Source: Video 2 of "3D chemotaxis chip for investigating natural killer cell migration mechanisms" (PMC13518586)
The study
The authors fill the narrow observation channel of a commercial chemotaxis slide with a synthetic PEG hydrogel, put primary human natural killer (NK) cells from healthy donors in the reservoir on one side and medium with or without the chemokine CXCL11 in the reservoir on the other, and track cells by live imaging.

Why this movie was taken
It is cited with the description of cell tracking in the chip. The file has no caption, so the donor, the gel formulation and whether CXCL11 was present are not certain; the passage citing it concerns the degradable, adhesive gel with CXCL11. The view is a single greyscale panel with no fluorescent colours. The methods describe projected z-stacks from a confocal microscope at 37 °C, on day 5 of culture. The printed clock runs from 0.0 to 73.2 min over 62 frames, about 1.2 min per frame if evenly spaced (the methods state 2 min). Scale bar 200 µm.

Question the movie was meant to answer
Are there cells in the hydrogel channel, and what, if anything, do they do over time?

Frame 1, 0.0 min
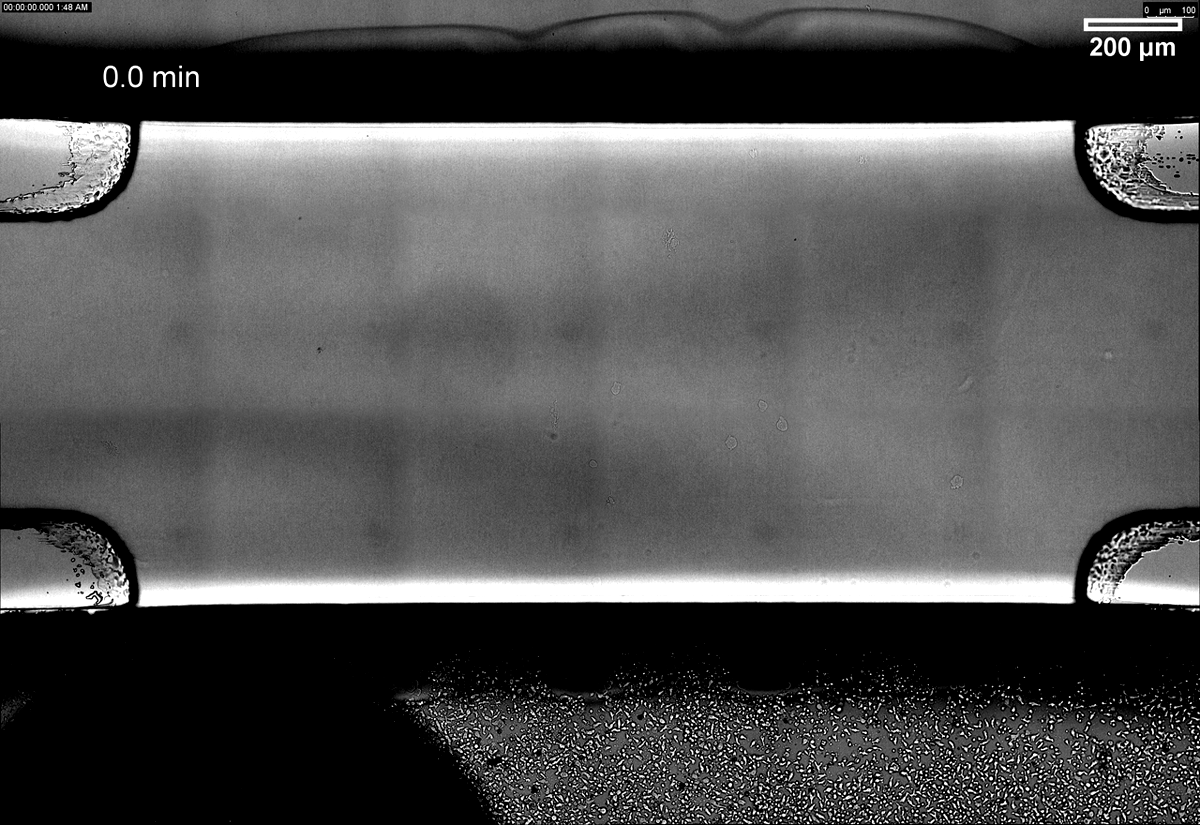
Natural killer cells are blood lymphocytes that patrol tissue by amoeboid crawling: actin pushes the front forward while myosin contraction pulls up the rear. Many carry CXCR3, the receptor for CXCL11, so a gradient of this chemokine can bias their direction (PMC5536003). Here they face a PEG hydrogel filling a channel about 1 mm across between two reservoirs. Such meshes are typically far finer than a cell, so entry probably requires protease-cleavable crosslinks or existing gaps, with adhesive ligands offering integrins a grip. The experiment asks whether cells cross from the loaded reservoir into this matrix and how they move there; whether CXCL11 is present in this recording is uncertain.

At the start, the population is strikingly uneven. The reservoir beside one channel edge holds a dense carpet of small, bright bodies, most likely the loaded NK cells, while the visible strip of the opposite reservoir shows no comparable crowd. The gel already holds a sparse population: about half a dozen thin-walled, cell-like outlines, roughly 12–20 µm across, lie mostly in the half nearer the loaded reservoir, with fainter ones beyond and a few granular bodies that could be debris or gel flaws. These cells probably entered before recording began. The dark band between the reservoir cells and the gel transmits almost no light, so any cells entering there would be hidden. One frame cannot show whether any of them is moving.

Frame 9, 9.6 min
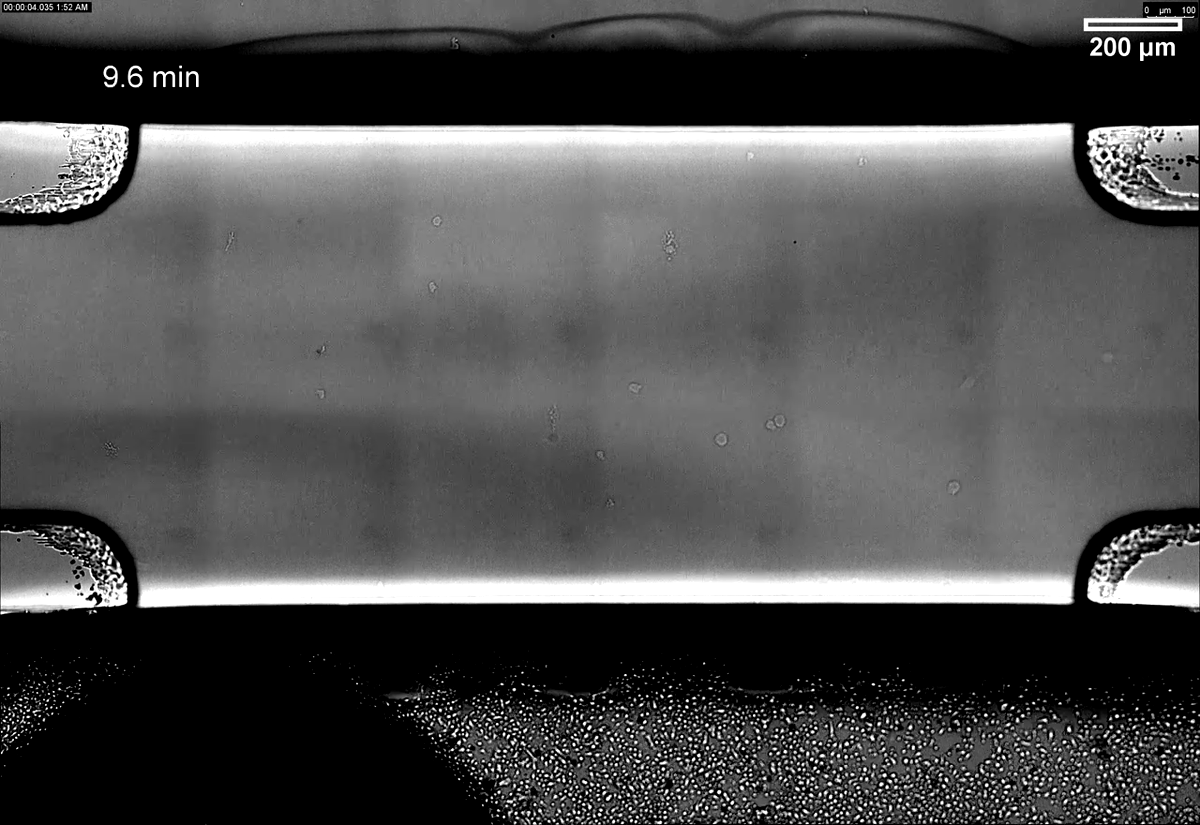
Several gel cells are already crawling. The clearest encounter is a small mid-gel cell that travels roughly 40 µm, closing on a larger, almost stationary neighbour until the two nearly touch. A second cell covers about 40 µm along the channel, while two other rounded cells shift only about 20 µm. Fixed marks in the gel hold position, ruling out drift. These moves give about 4 µm/min by the printed clock, but the microscope's own stamp advances only 4 min here, which would make it nearer 10; either is within the lymphocyte range. Actin-driven protrusion with rear contraction probably powers the crawling, though the machinery is not visible.

Further cells grow distinct where they lie, some near the edge farthest from the loaded reservoir. Crossing about 1 mm in this time would far outpace lymphocyte crawling, so improving focus probably revealed them. The newly visible bodies in the loaded reservoir need not be arrivals either.

The small crawler heads roughly toward the loaded reservoir and the second runs along the channel, so there is no sign yet of a shared direction. Beyond the gel, an irregular body the size of the crawlers comes out of the dark band into the opposite reservoir's margin. It is probably a cell, but where it was before is hidden.

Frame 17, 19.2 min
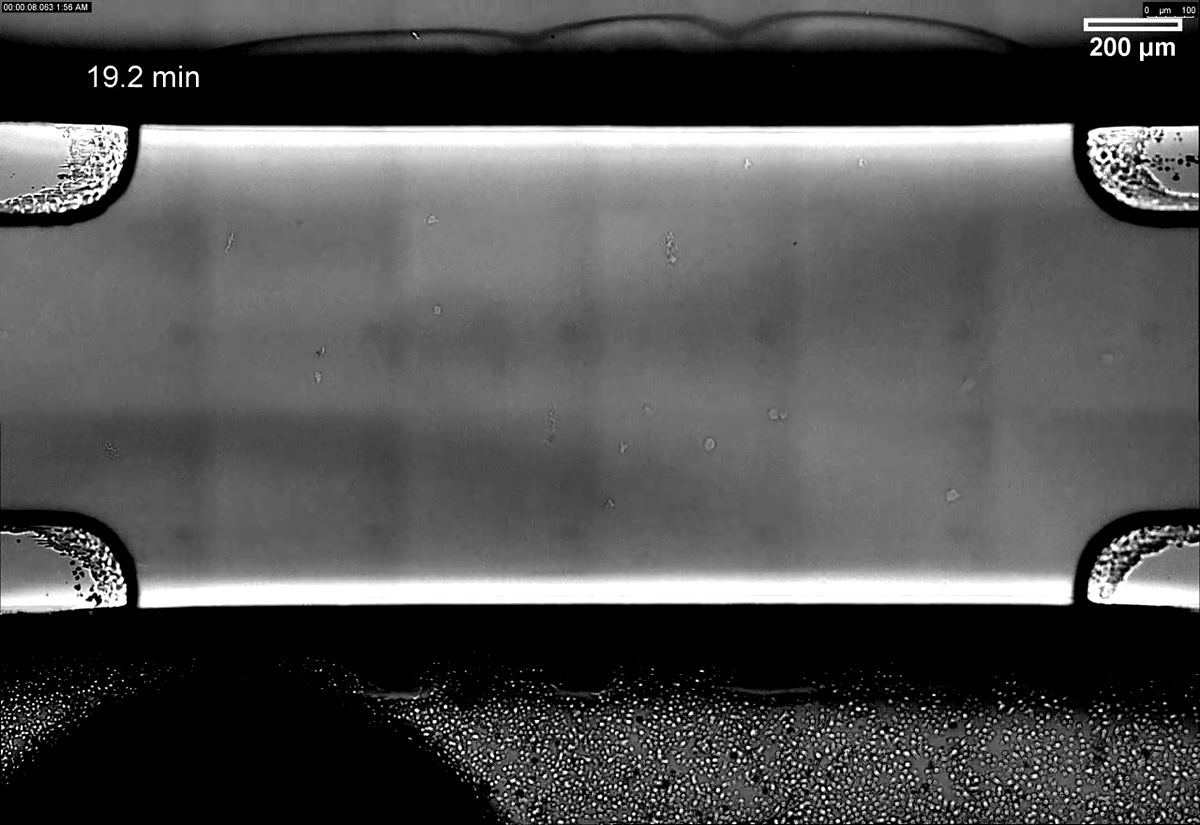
Several cells are now clearly crawling inside the gel. One mid-gel cell travels about 50 µm toward the loaded reservoir, losing its round outline, while another in the opposite half of the gel covers a similar distance the same way. A third, small cell also covers about 50 µm, first along the channel and then turning away from that reservoir as it elongates, and the larger round cell nearby shifts only about 25 µm. Fixed gel marks stay put, so the net speeds, about 5 µm/min by the printed clock or 12 by the microscope's stamp, reflect active movement.

The rounding, elongation and turning fit amoeboid motility, probably with cortical contraction remodelling the cell body. Neighbours head in different directions, which argues against a strong shared gradient response so far.

The earlier crawler has reached its larger neighbour and remains beside it, shifting around it. Such contact could be adhesive, but the projection could also merely overlap cells at different depths.

In the opposite reservoir's margin, the body that came out of the dark band changes shape and glides about 85 µm along the gel's border. That behaviour fits another crawling cell on the far side, though its route there is unknown. No crossing from the loaded reservoir into the gel is visible.

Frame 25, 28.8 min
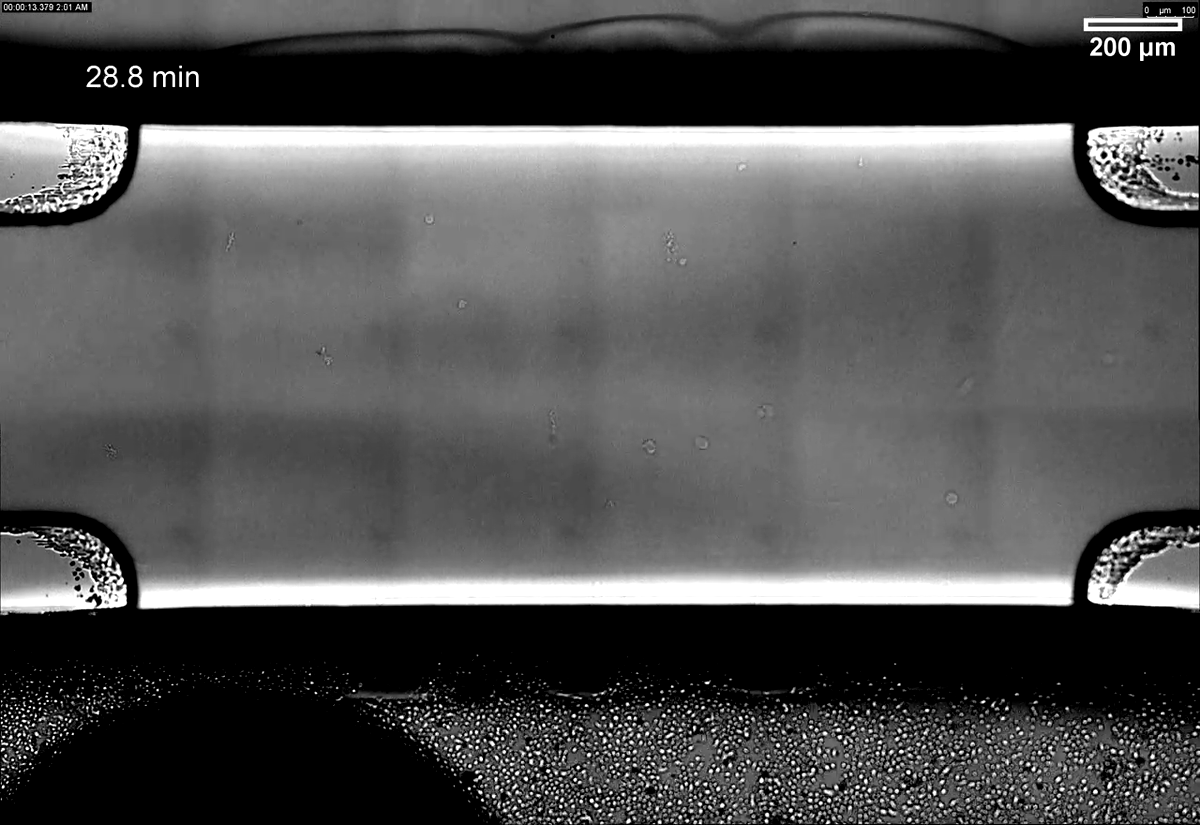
Two mid-gel crawlers meet and stay together, the main event of this interval. The larger comes about 75 µm toward the loaded reservoir while the small one comes about 50 µm along the channel. They touch at about 25 min and then wrap into one compact outline beside a round neighbour that barely moves. Both moved toward the other before touching, but chance could bring two searching cells together, so attraction is only a guess; the contact itself is probably adhesive.

The other gel cells keep crawling without a common heading. One in the opposite half travels about 50 µm along the channel. Another covers about 40 µm away from the loaded reservoir and ends beside a fixed dark mark. Near the opposite edge, a cell crawls off a fixed granular body it had been lying on. This scatter fits largely undirected searching, with no sign of a strong shared gradient response.

Shape also varies with little travel: a cell near the loaded side becomes nearly round almost in place, probably as protrusions retract and cortical tension pulls it back to a sphere. The earlier pair keeps rearranging while shifting only about 25 µm, which makes chance overlap less likely.

The shadow over the loaded reservoir recedes, uncovering cells there; these are not arrivals, and no entry into the gel is seen.

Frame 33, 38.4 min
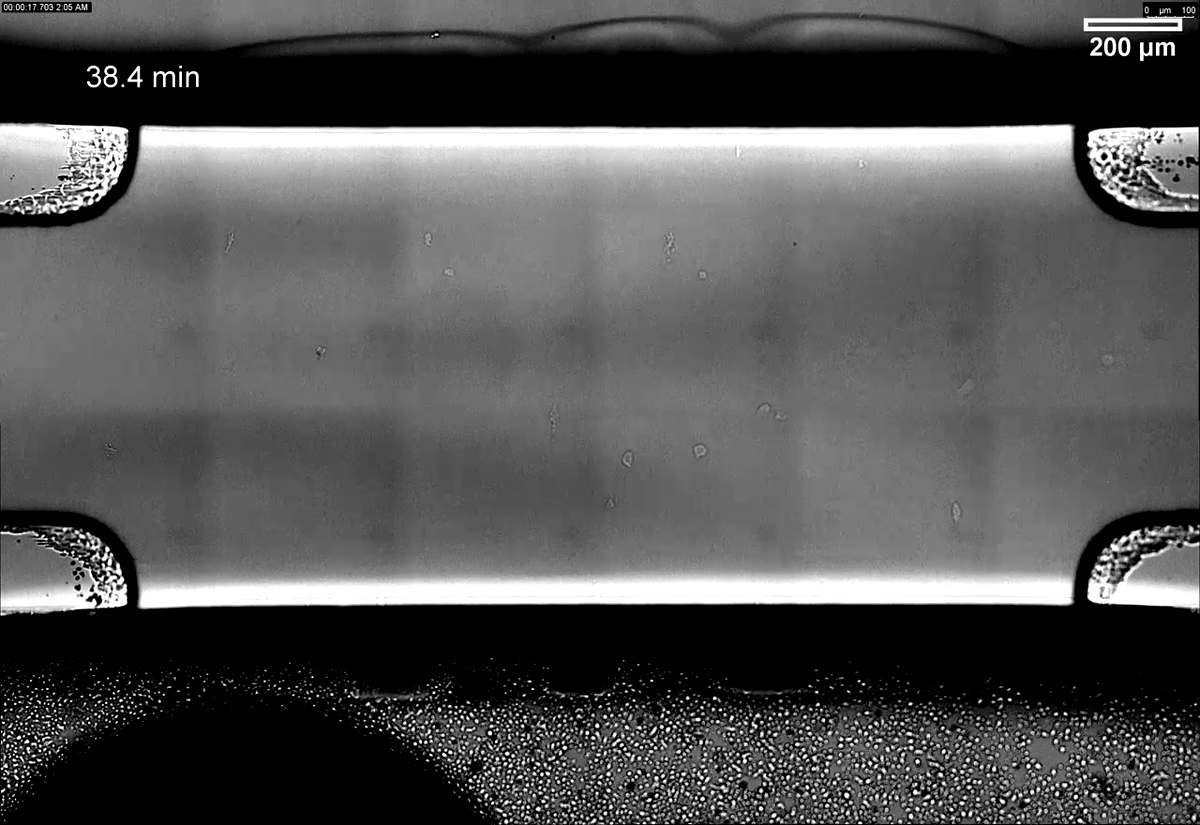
The gel cells keep changing shape and direction, and contact does not stop them moving. The two cells that met in mid-gel travel on together as one compact, reshaping outline, about 50 µm away from their round neighbour and along the channel. Moving in step makes a chance overlap at different depths unlikely and suggests the two are attached, though no adhesion molecule is visible.

The round cell near the loaded side stretches out again within a few minutes and becomes a spindle, shifting about 25–30 µm toward that reservoir. Its rounding was therefore a reversible pause, consistent with amoeboid cycles of protrusion and cortical contraction. A second round cell, nearer the opposite side, also elongates and moves about 35 µm the same way.

Others disagree on heading: one travels about 70 µm toward the opposite reservoir, roughly 7 µm/min net by the printed clock (16 by the microscope's stamp), while a cell near that edge, now elongated, creeps about 30 µm toward it. The other, longer-lasting pair resolves into two bodies that pivot and partly separate, which suggests loose contact.

A bright, shape-changing body comes out of the dark band into the opposite reservoir's margin. A body there had slipped into that band earlier, so this is probably the same cell wandering back. Whether it ever crossed the gel cannot be traced.

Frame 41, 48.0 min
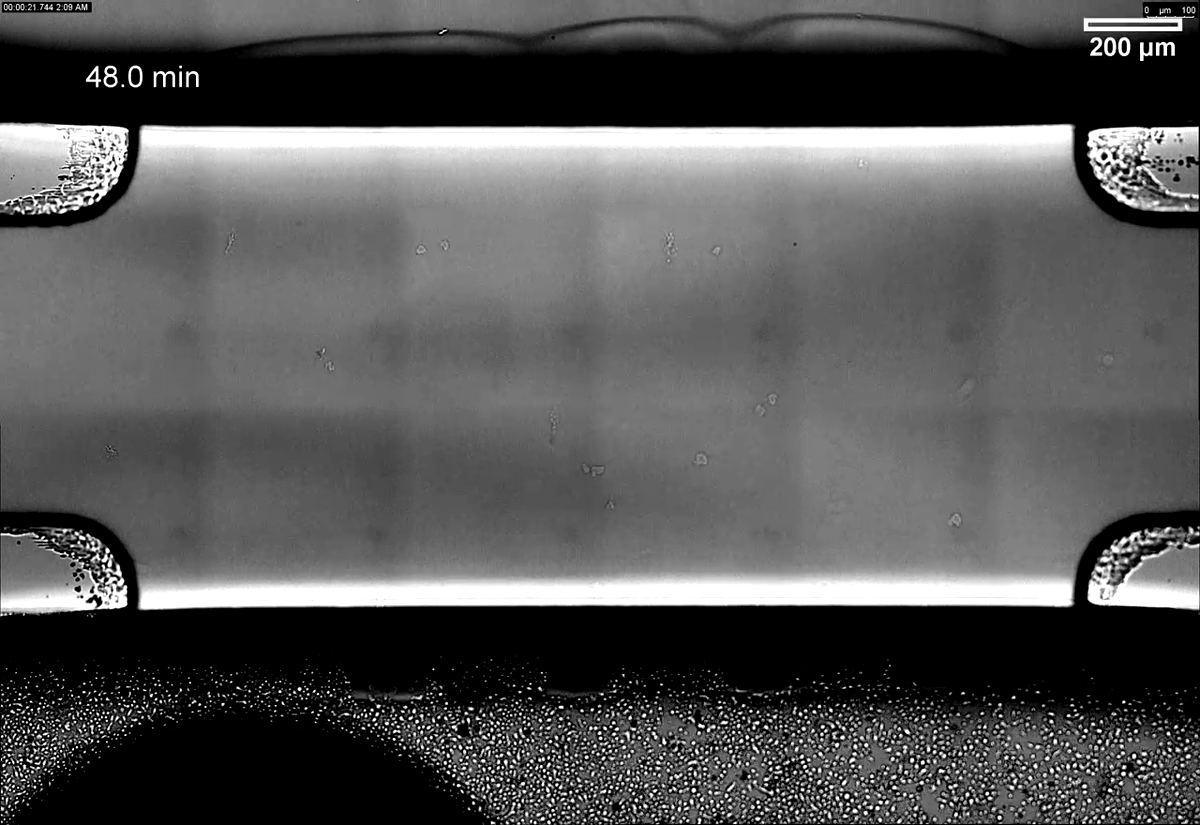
The gel cells go on alternating between crawling and pausing, and two move as a couple. The mid-gel pair that formed earlier loosens into a small and a large cell, at most about 40 µm apart, yet both keep going the same way along the channel for about 65–75 µm and touch again at the end. Staying together through a partial separation strengthens the case for a real association, perhaps a tether between them, though none is visible.

The spindle near the loaded reservoir draws in again while advancing about 17 µm toward it, probably another round of actin-driven extension and cortical contraction. A cell lying against a fixed dark mark moves off it, partly toward the loaded side.

Two cells in the opposite half each advance about 55 µm, mainly toward the opposite reservoir, roughly 6 µm/min net by the printed clock (14 by the microscope's stamp), and one ends near a slower neighbour. That is the expected direction if CXCL11 lies on that side. A third, elongated cell creeps into the glare at that edge by about 42 min and is lost; it may be leaving the gel, but no exit can be followed. Headings overall remain mixed, so any bias is weak.

The other loose pair stays close as two bodies. The body in the opposite reservoir moves away from the gel and then turns back, so it is probably crawling rather than carried.

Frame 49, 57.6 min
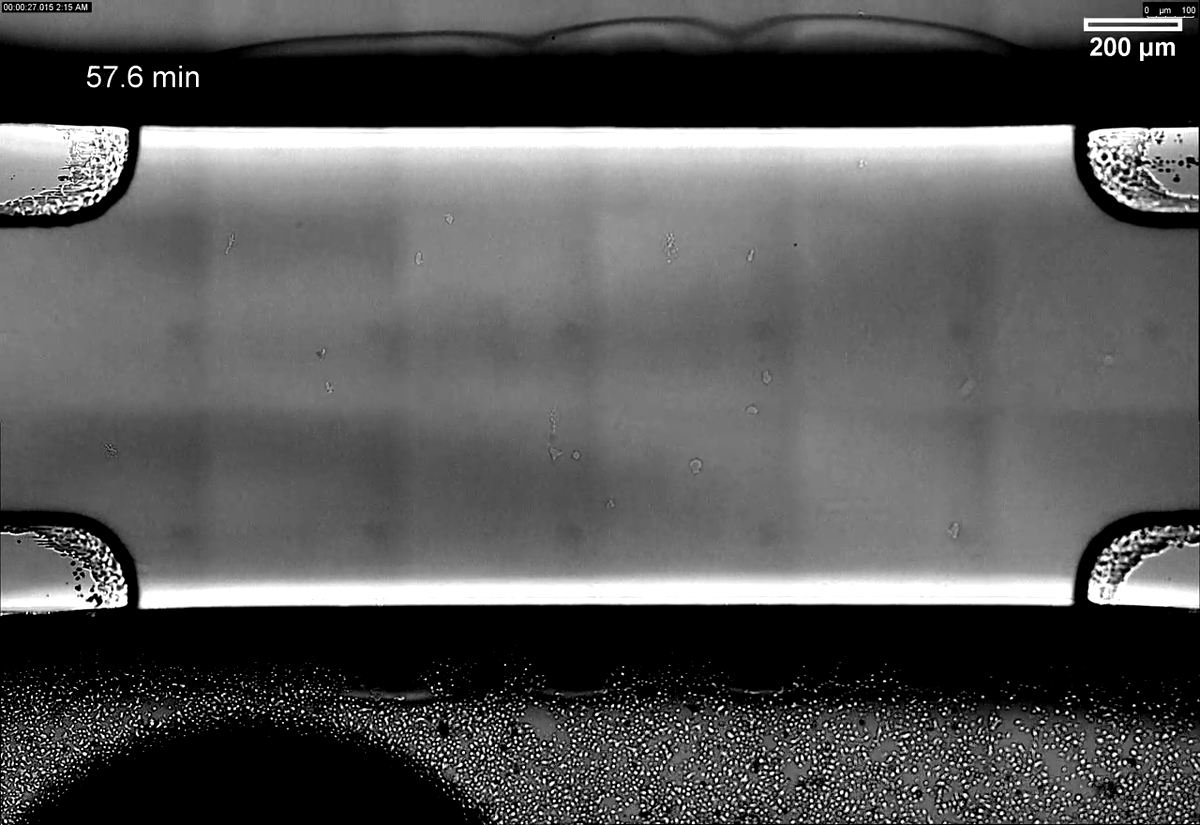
The gel cells are now mostly dispersing, so their encounters look like temporary associations. The couple that had travelled together merges once more, then parts at about 52 min: the larger crawls on to a fixed granular streak while the small one rounds up and slows. The long-lived pair also breaks up, as one partner moves about 45 µm toward the opposite reservoir and the other, still a rounded cell, shifts about 20 µm. Two other close neighbours nearer that reservoir separate too, one travelling about 55 µm toward it and the other drifting slightly the opposite way.

A cell that had been lying against a fixed dark mark stretches out late in the interval and moves about 45 µm toward the loaded reservoir. The mark stays, so it is probably debris, a gel flaw or a dead cell.

A rounder cell elongates and covers roughly 70 µm along the channel, over 7 µm/min net by the printed clock, probably having re-polarized its actin front. The repeatedly rounding cell near the loaded side turns irregular and advances another 25 µm toward that reservoir.

Headings stay mixed, favouring random searching. The body in the opposite reservoir moves away from the gel and leaves the field; its earlier turning back makes passive flow unlikely.

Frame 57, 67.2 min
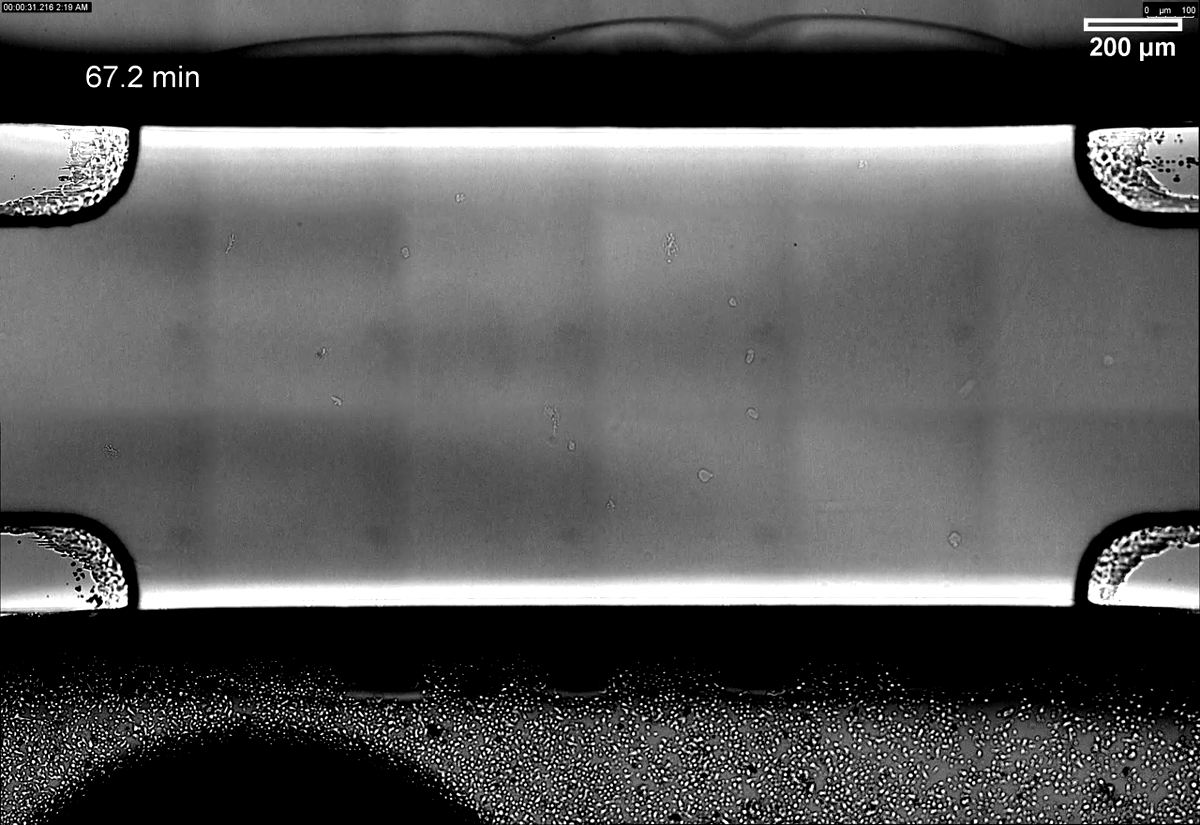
The gel cells continue their crawl-and-pause cycle, and one displays the sequence clearly. A mid-gel cell that had left a fixed dark mark first draws in to a nearly round body. It then breaks symmetry and stretches into a spindle, ending roughly 30 µm closer to the loaded reservoir. This order suggests contraction and loss of polarity, then a new actin-rich front, though neither is visible directly. The dark body it left is unchanged, favouring debris or a gel flaw.

The repeatedly rounding cell near the loaded side becomes round again while shifting about 17 µm. Its steps are small but keep the same direction: since the start it has come roughly 120 µm toward that reservoir along an almost straight path, making it a slow, persistent crawler.

Others go the opposite way. Two cells advance about 45–55 µm toward the opposite reservoir, and the larger member of the former couple climbs about 80 µm that way alongside a fixed granular streak, which may offer a surface or a gap to follow. A further cell covers about 100 µm toward the loaded side, roughly 11 µm/min by the printed clock and about 25 by the microscope's stamp, the largest net shift so far. Searching with no evident shared bias remains the best reading, and no entry into the gel is seen.

